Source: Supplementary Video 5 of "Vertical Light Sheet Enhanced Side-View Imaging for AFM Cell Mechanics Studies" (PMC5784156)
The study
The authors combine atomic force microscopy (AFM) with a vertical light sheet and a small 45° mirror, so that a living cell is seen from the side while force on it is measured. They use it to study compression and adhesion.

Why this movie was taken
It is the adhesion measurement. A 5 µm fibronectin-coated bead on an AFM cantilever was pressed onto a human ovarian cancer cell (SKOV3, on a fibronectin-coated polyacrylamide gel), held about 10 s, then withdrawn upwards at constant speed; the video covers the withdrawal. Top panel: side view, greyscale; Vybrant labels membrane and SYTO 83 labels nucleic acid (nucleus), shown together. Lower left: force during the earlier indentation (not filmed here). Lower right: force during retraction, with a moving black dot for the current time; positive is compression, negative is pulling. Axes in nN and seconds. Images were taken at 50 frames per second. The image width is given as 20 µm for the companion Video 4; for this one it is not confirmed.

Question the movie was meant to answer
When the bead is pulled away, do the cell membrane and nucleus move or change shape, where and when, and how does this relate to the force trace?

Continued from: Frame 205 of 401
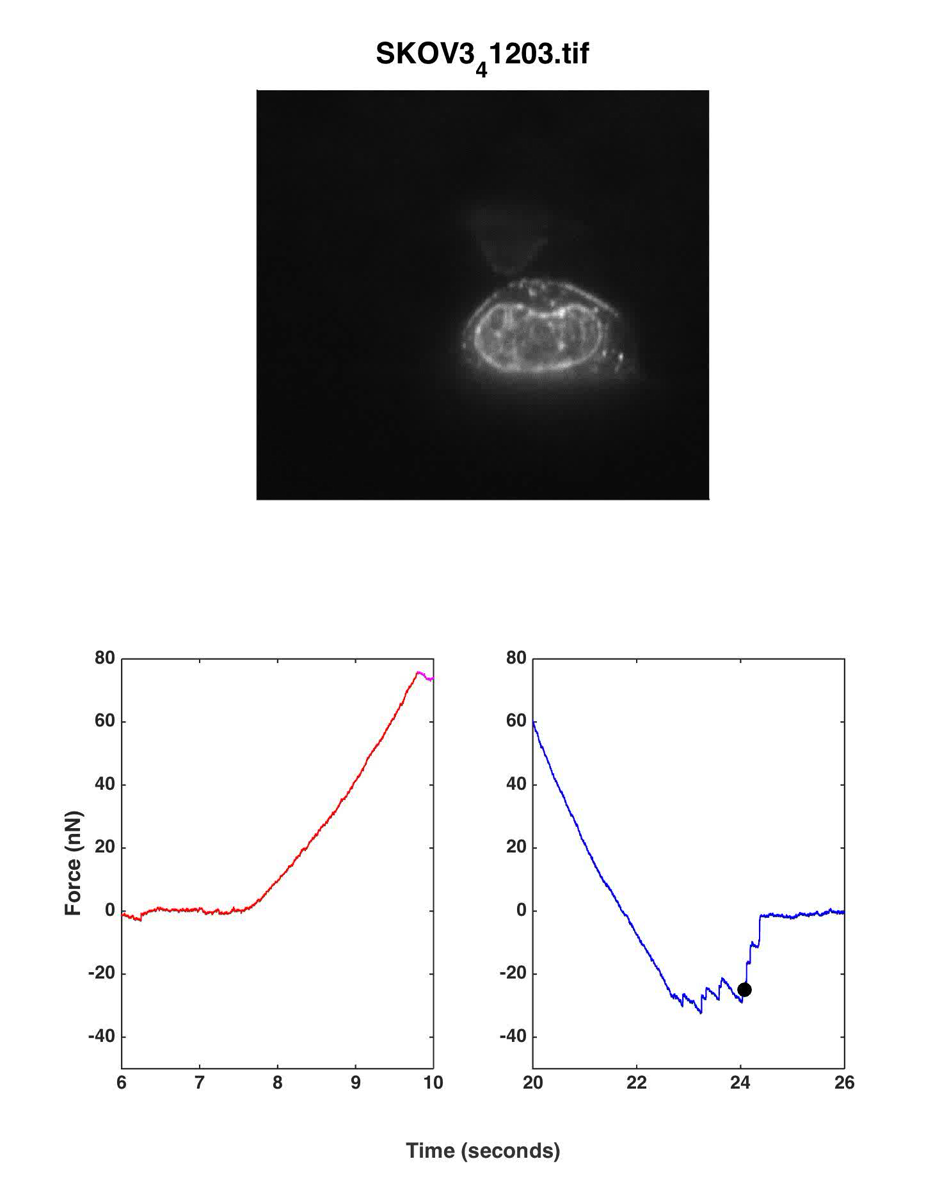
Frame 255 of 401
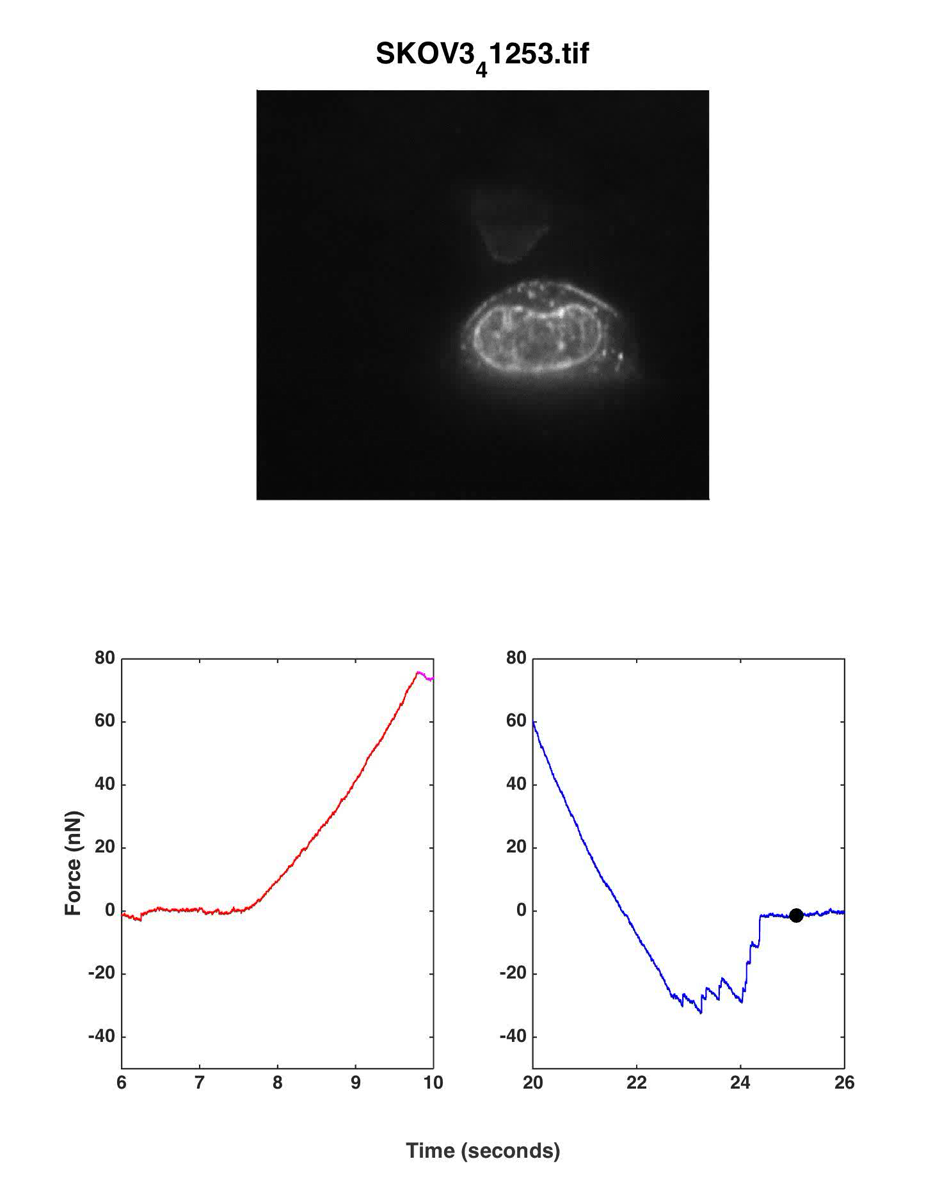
The cell loses nearly all of its hold on the bead in a rapid cascade. Tension falls from −25 to about −16 nN, pauses near −11 nN, then drops to about −1.5 nN near 24.4 s. Successive groups of links, probably integrin-fibronectin bonds, seem to fail as fewer survivors carry the load. The bead, seen as a faint wedge with a rounded tip, then rises freely above a widening gap.

The cell springs back in the same steps. The membrane under the bead drops by roughly 0.5 µm, and the last small peak of membrane, still drawn toward the bead during the pause, collapses as the final 8–9 nN is lost. The nuclear shoulder sinks by about 0.2 µm in all, nearly 0.1 µm of it in that last 20 ms step, and the lower nuclear face on the same side settles by about 0.1 µm. The far side of the nucleus stays still. Adhesive tension had therefore been lifting the nucleus locally, and the recoil was largely elastic.

Force then stays near −1 to −2 nN for about 0.7 s. A few membrane tethers could contribute, but none is visible, and drag or baseline offset could explain it equally well. The notch remains with almost no load on the cell.

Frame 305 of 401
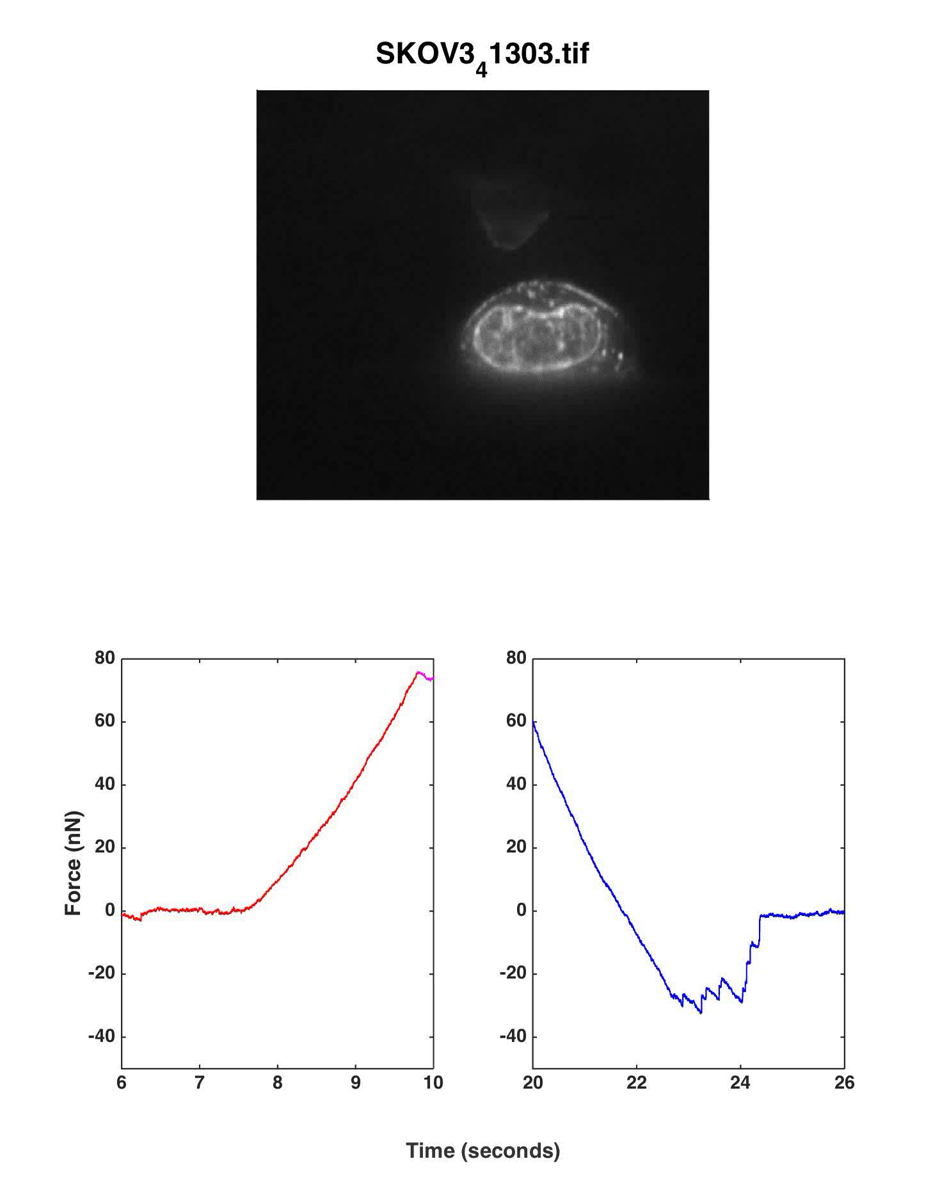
The cell is now resting after detachment, with no measurable pull left on it. Force drifts from about −2 nN to within roughly 1 nN of zero by 26 s, without a clear step, and the dot then disappears because the plotted trace has ended. The bead keeps rising steadily while the cell stays put. Steady drag should persist during constant-speed withdrawal, so it explains this drift poorly. Baseline wander is likeliest, since the approach trace varied by 2–3 nN before contact. In monocytes, single membrane tethers carried about 25–40 pN (PMC3656870), so dozens would be needed, and none is visible.

About 1.7 s after the last large rupture, the fast elastic recoil is over and the membrane keeps its arch over the vesicle-like cytoplasm. The whole cell, including parts far from the bead, creeps upward by only a few tens of nanometres, so slow gel recovery or stage drift is likelier than a change in the cell. The nuclear shoulder that lay under the bead stays rounded, so the persistent notch lies beside the pressed region; it may have been there before indentation, or be recovering over many seconds.

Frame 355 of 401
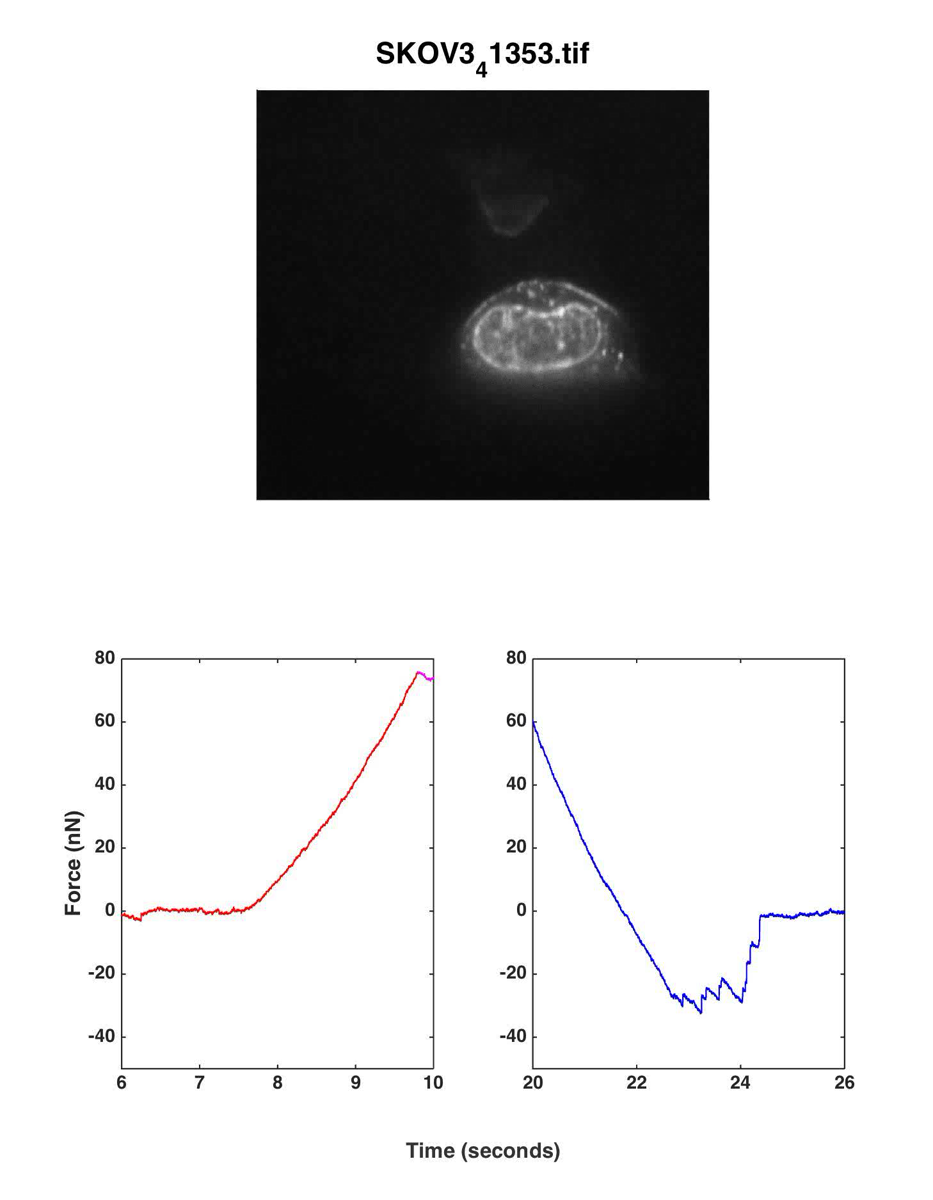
The cell stays in its resting shape, and over this further second neither membrane nor nucleus visibly changes shape. The bead keeps rising while the membrane's peak stays put, and no strand spans the widening gap. Any remaining tether would have to be too thin or dim to see, and force can no longer test for one because the plotted trace has ended.

About 2.7 s after the last large rupture, the membrane still arches over the vesicle-like cytoplasm. Part of the rise under the bead was therefore drawn up by adhesive links and lost when they broke, while the arch that outlasts them is shape recovery, with cytoplasm refilling the hollow as the bead lifted, or a lasting deformation.

The nucleus keeps its notch and shows no change of its own. It shares the same slow, whole-cell upward creep of a few tens of nanometres, so nothing here reports further nuclear recovery, and a notch present before indentation remains equally possible.

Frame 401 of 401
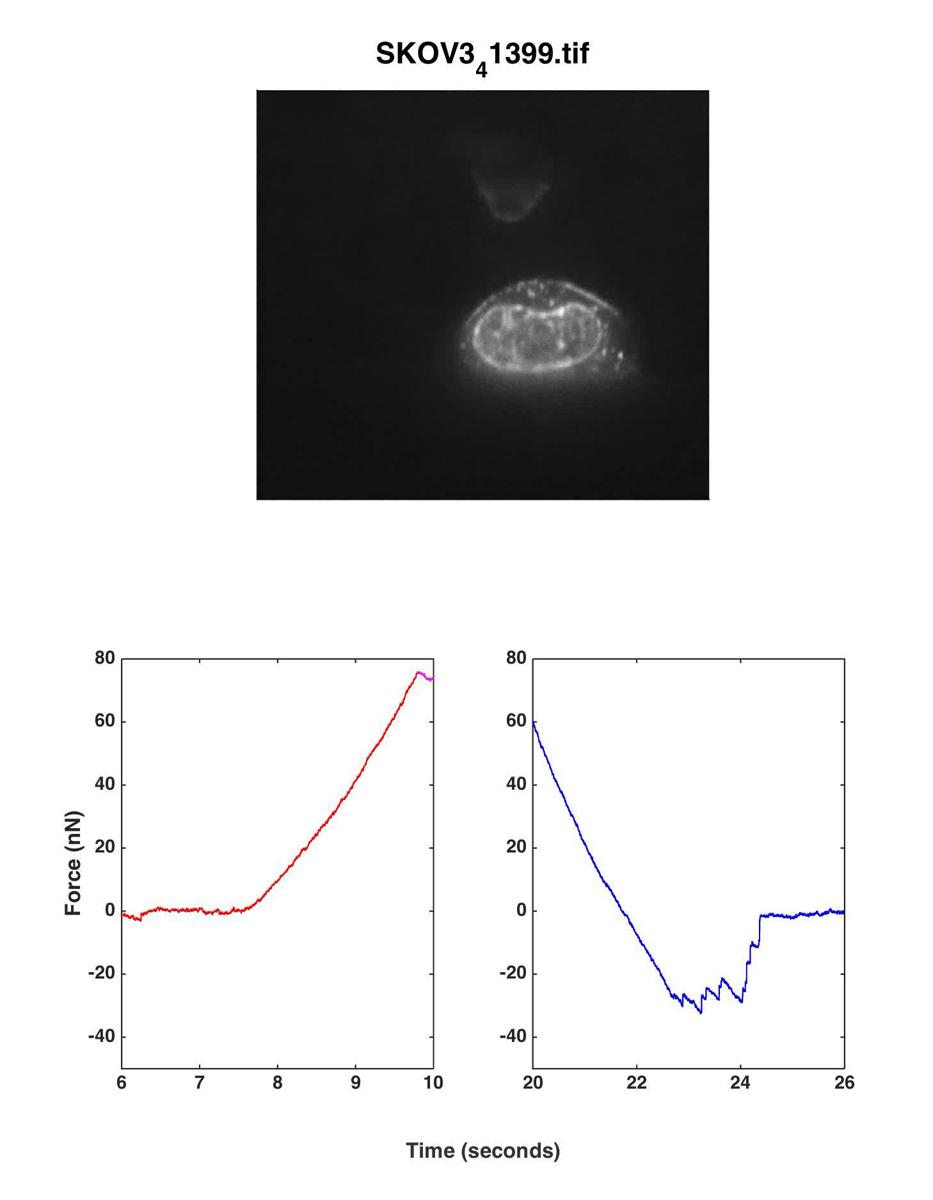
The cell stays at rest to the end of the movie, about 3.6 s after the last large rupture. Its membrane keeps the arch over the vesicle-like cytoplasm, and its nucleus keeps the off-axis notch, while the rounded cap, the bead's underside, moves steadily away. No strand links the two. The cap's faint rim is not by itself evidence of torn membrane, because in a companion recording such a rim is already present before contact. These images cannot tell whether links broke at the bead or the membrane failed.

Over the whole withdrawal, the membrane under the bead rose by roughly 2 µm or more and then fell back by about half a micrometre as the bead let go. The nuclear shoulder beneath it rose by about 0.9 µm during unloading and about 0.4 µm more during pulling, then recoiled by about 0.2 µm in steps that coincided with ruptures. The adhesive load was therefore partly transmitted to the nucleus through cortex and cytoskeleton or cytoplasm; the movie does not show which. The rest of the pulling-phase rise was probably slow recovery from compression.

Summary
A SKOV3 cell spread on fibronectin gel was pressed by a fibronectin-coated bead, giving its surface integrins about 10 s to bind. Cortex and adhesions hold the surface, while the stiffer nucleus sits just beneath; the bead pressed on one shoulder of it. From 20 to 21.75 s, compression fell smoothly from about 60 nN to zero, and membrane, nucleus and probably gel sprang back together. Pulling then rose at about 26–28 nN/s, showing that the cell was holding the bead, probably through integrin–fibronectin bonds, and the surface and nucleus kept rising. From about 22.9 s the attachment failed in steps, peaking near −32 nN at 23.25 s and reloading between slips; the nucleus was lifted and let down with the load. A final cascade from about 24.05 to 24.4 s left almost no force, and membrane and nucleus recoiled. The bead then moved away while the cell kept an arched surface to 28 s.

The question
Yes, both move, mainly beneath the bead. Lengths are rough, scaled from the bead; the image is probably about 50 µm wide, not 20. During unloading (frames 1–94) the membrane rises more than 1 µm, the nuclear shoulder about 0.9 µm (a tenth of nuclear height) and the lower nuclear face about 0.2 µm. During the pull (frames 94–163) the membrane rises about another micrometre and the nuclear shoulder about 0.4 µm. From frame 163 the nucleus follows the sawtooth: it sinks about 50 nm in the single step of the 23.6 s rupture (frames 180–181), rises again as tension rebuilds, and sinks about 0.2 µm through the cascade, nearly half of it in one step at 24.37 s (frames 219–220). The membrane falls about 0.5 µm. The far side of the nucleus does not recoil. Afterwards only a uniform creep of about 0.1 µm remains, possibly gel recovery or drift. So most shape change follows release of compression, and a smaller, elastic part follows the adhesive pull. Out-of-plane movement and the shape before indentation remain unknown.

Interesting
1. Nuclear height repeats the force sawtooth within 20 ms, so the bead is mechanically coupled to the nucleus. Fairly sure; in companion Video 3 a nucleus is likewise lifted, by about 0.8 µm, and snaps back at release. Linking proteins of the nuclear envelope, intermediate filaments or simply squeezed cytoplasm could carry it. Repeat with those links disrupted and with actin or vimentin labelled.

2. By frame 205 a dark gap approaching 1 µm separates the bead's underside from the membrane in this plane, yet the pull is still about −25 nN. A small membrane peak beneath the bead collapses only with the last 8–9 nN (frames 219–220). The load may pass through unresolved strands or an adhesion outside the light sheet. Moderately sure of the gap, unsure of the path. Image several planes with membrane and actin labels, and block integrins.

3. The remaining nuclear notch lies beside the bead's axis, over the middle of the nucleus, and a nucleus in companion Video 4 has a similar notch before contact. It may be a pre-existing fold rather than a bead imprint. Moderately sure. Image this cell before contact, with a lamin label, and follow it for minutes.

